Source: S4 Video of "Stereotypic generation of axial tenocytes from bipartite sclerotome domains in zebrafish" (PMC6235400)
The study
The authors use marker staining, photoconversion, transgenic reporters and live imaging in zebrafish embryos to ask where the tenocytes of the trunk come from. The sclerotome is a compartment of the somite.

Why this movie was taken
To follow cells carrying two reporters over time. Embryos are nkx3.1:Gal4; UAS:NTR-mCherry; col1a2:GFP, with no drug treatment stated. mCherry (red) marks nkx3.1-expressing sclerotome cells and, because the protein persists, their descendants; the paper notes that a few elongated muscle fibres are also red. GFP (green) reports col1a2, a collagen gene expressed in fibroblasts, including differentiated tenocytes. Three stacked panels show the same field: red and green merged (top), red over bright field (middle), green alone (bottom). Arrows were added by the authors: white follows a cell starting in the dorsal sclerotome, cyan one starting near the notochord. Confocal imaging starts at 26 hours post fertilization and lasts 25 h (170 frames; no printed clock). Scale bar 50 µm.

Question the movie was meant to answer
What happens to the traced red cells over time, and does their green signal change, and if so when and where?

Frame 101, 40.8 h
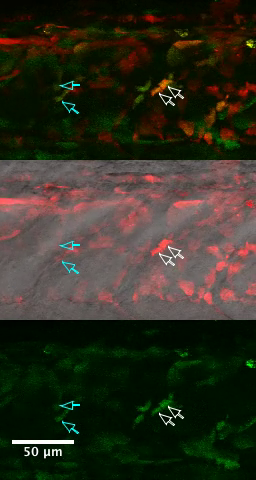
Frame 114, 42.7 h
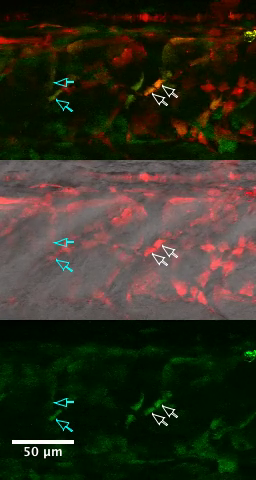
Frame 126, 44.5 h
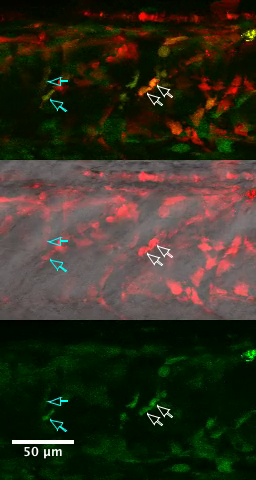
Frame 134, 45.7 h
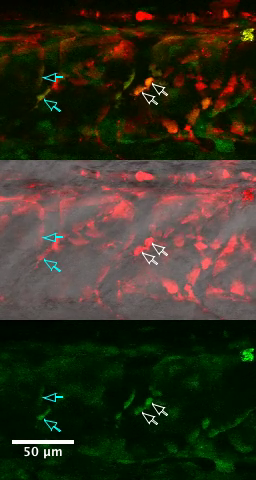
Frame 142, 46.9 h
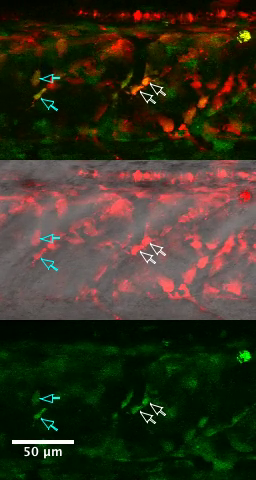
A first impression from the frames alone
A col1a2-expressing boundary cell divides along the boundary and its daughters stay joined end to end for about 12 h. Seen: the spindle, already GFP-positive and parked for over 10 h, rounds near 39.0 h, is marked as two from about 39.2 h, and becomes two notched bodies in line with the boundary. They are still touching and GFP-positive at 51.0 h. Inference: cells that have begun tenocyte differentiation can add to the boundary population by oriented division in place, so tenocyte number need not depend only on newly arriving migrants. Boundary matrix or tension may orient the spindle. A lasting contact could be adhesion or an unfinished cytoplasmic bridge. Inherited GFP means continued col1a2 transcription in both daughters is not proven.

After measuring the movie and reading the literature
A collagen-positive tendon precursor divides at muscle boundary
In one fish embryo, a cell that had stayed close to the border between two muscle blocks for about nine hours, with its collagen reporter rising, rounded up and split along that border into two cells the authors mark as tendon cells, which lay end to end for the remaining 12 hours.

Untested first: there is no nuclear label, no tenocyte marker at the time of division, and no test of tension or of a bridge between daughters. What follows rests on one fully documented cell.

Zebrafish trunk tendon cells settle along the oblique boundaries between muscle blocks. The white-marked cell is in place by about 29 h. It is not strictly parked: it slips 4-6 um relative to the tissue over the next nine hours. Its collagen reporter rises from 54 to 91 over a flat background. At 39.0 h it rounds and brightens, and by 39.6 h it has stretched out again. A waist resolves at about 40.9 h. Both bodies stay green and abut to 51.0 h, and the authors mark both as tenocytes. This is a convincing mitosis.

How general is it? A green neighbour divides half an hour later, but it lies 4-7 um off the boundary line, its daughters are about 25 degrees off it, and it is unmarked. In S5 Video a cell at the boundary yields two marked tenocytes, without a collagen reporter. Against this, the lower cyan cell in this movie, also a marked tenocyte, does not divide again. So 1 of 2 traced reporter-positive boundary cells divides there.

The orientation claim is weaker. The white daughters lie within about 5 degrees of the boundary texture, but the mother was already elongated that way, and an S5 cell elongated across the boundary divided across it. In 16 divisions from a wider scan, 13 kept the earlier long axis within 20 degrees, against about 3.6 expected by chance; two did not (59 and 78 degrees). Selection was not blind and favoured elongated cells. Cell shape is a reasonable guide, not a rule; boundary tension is neither shown nor excluded.

Lasting contact occurs in 2 of 4 followed pairs. In the white pair the waist generally deepens and the spacing grows, so confinement suffices; a bridge is unlikely and specific adhesion is unproven. Continued transcription in the daughters is undecided.

The source annotates these daughters and reports division counts, but its narrative is division and then movement to the junction. Figs 4-7 and S6 do not discuss division after arrival. The nearest opened relative, PMC7644104, reports similar division counts for perivascular fibroblasts. Because scxa fills the junction between 36 and 42 h, 'precursor' is the safer word.

Verdict: a real and modest observation. Division of a col1a2-positive precursor near the boundary is seen once in full, with two partial parallels. Tension-driven orientation and physically joined daughters are not supported.

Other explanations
1. Two overlapping cells that separate. For: no nuclear label. Against: rounding, brightness peak and symmetric elongation within about 40 min, the same sequence as clear S5 divisions. About 3%.

2. Boundary matrix or tension orients the spindle independently of shape. For: white daughters within about 5 deg of the boundary; S5 cyan; two of 16 scanned divisions ignore the pre-division axis, so shape is not the whole story. Against: the white cell was already elongated that way; neighbour about 25 deg off; S5 white across. Embryos are in tricaine. Not separable; about 15%.

3. Specific adhesion (about 15%) or unfinished bridge (about 5%). For: white pair abuts for 12 h. Against: waist generally deepens, spacing grows, 2 of 4 pairs part. Simple confinement suffices.

4. GFP carried over without new transcription in the daughters. Mean green stays at 78-88 while segmented area grows and background rises from 17 to 25: undecided.

5. Cell had not settled but was still drifting along the boundary. For: 4-6 um slip relative to tissue over about 9 h. Against: this is under half a cell length in the same oblique place. Cannot be excluded for small movements; about 15%.

6. Artefact of drift, splice or focus. Two cells round at different frames and tissue drift is smooth. Under 2%.

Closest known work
Nearest opened: PMC6235400 (source). Same cells, annotated daughters and division counts. Left as new: one traced cell that is already GFP-positive and near the boundary when it divides, its axis, and how long the sisters abut.

PMC7644104 (opened at division passages): same lab and sclerotome reporter; progenitors divide 1-2 times to give perivascular fibroblasts and interstitial cells; a different end cell.

PMC6345564 (opened at searched passages): zebrafish trunk tenocytes and force; proliferation only as cited rat exercise work.

PMC12425304 (opened; no match for divide, division, proliferat, daughter): migration of the same precursors.

PMC12040314 (opened at searched passages): tenocyte transcriptome and force; no tenocyte division data found.

Abstracts only, not opened: PMC7521479, PMC4872764, PMC4910015 (division along the interphase long axis or adhesion geometry in other cells); PMC5634781 (oriented division in chick cartilage).

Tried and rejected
Structure tensor for boundary angle: incoherent (0.09-0.29), replaced by line projection, which has a broad 30-42 deg peak. A strict long-axis rule from five chosen events: rejected after the wider scan gave two exceptions (59, 78 deg) and only 9 of 16 within 15 deg. In the cruder first scan, 4 of the 5 later-kept main-movie events differed by 25-54 deg; adaptive outlines gave 16-29 deg for those, with outlines merging into neighbours in several. That scan also missed the main white and green-neighbour divisions and returned non-divisions, so it gives no rate. Neighbour as a second on-boundary case: rejected (4-7 um off the line, about 25 deg off axis). Strict 'parked': rejected. The first drift script failed on a software argument and was rerun. Dating separation by the f90 arrow and the joined or bridge claim: not supported. Main cyan-upper outlines are partly hidden by arrows.

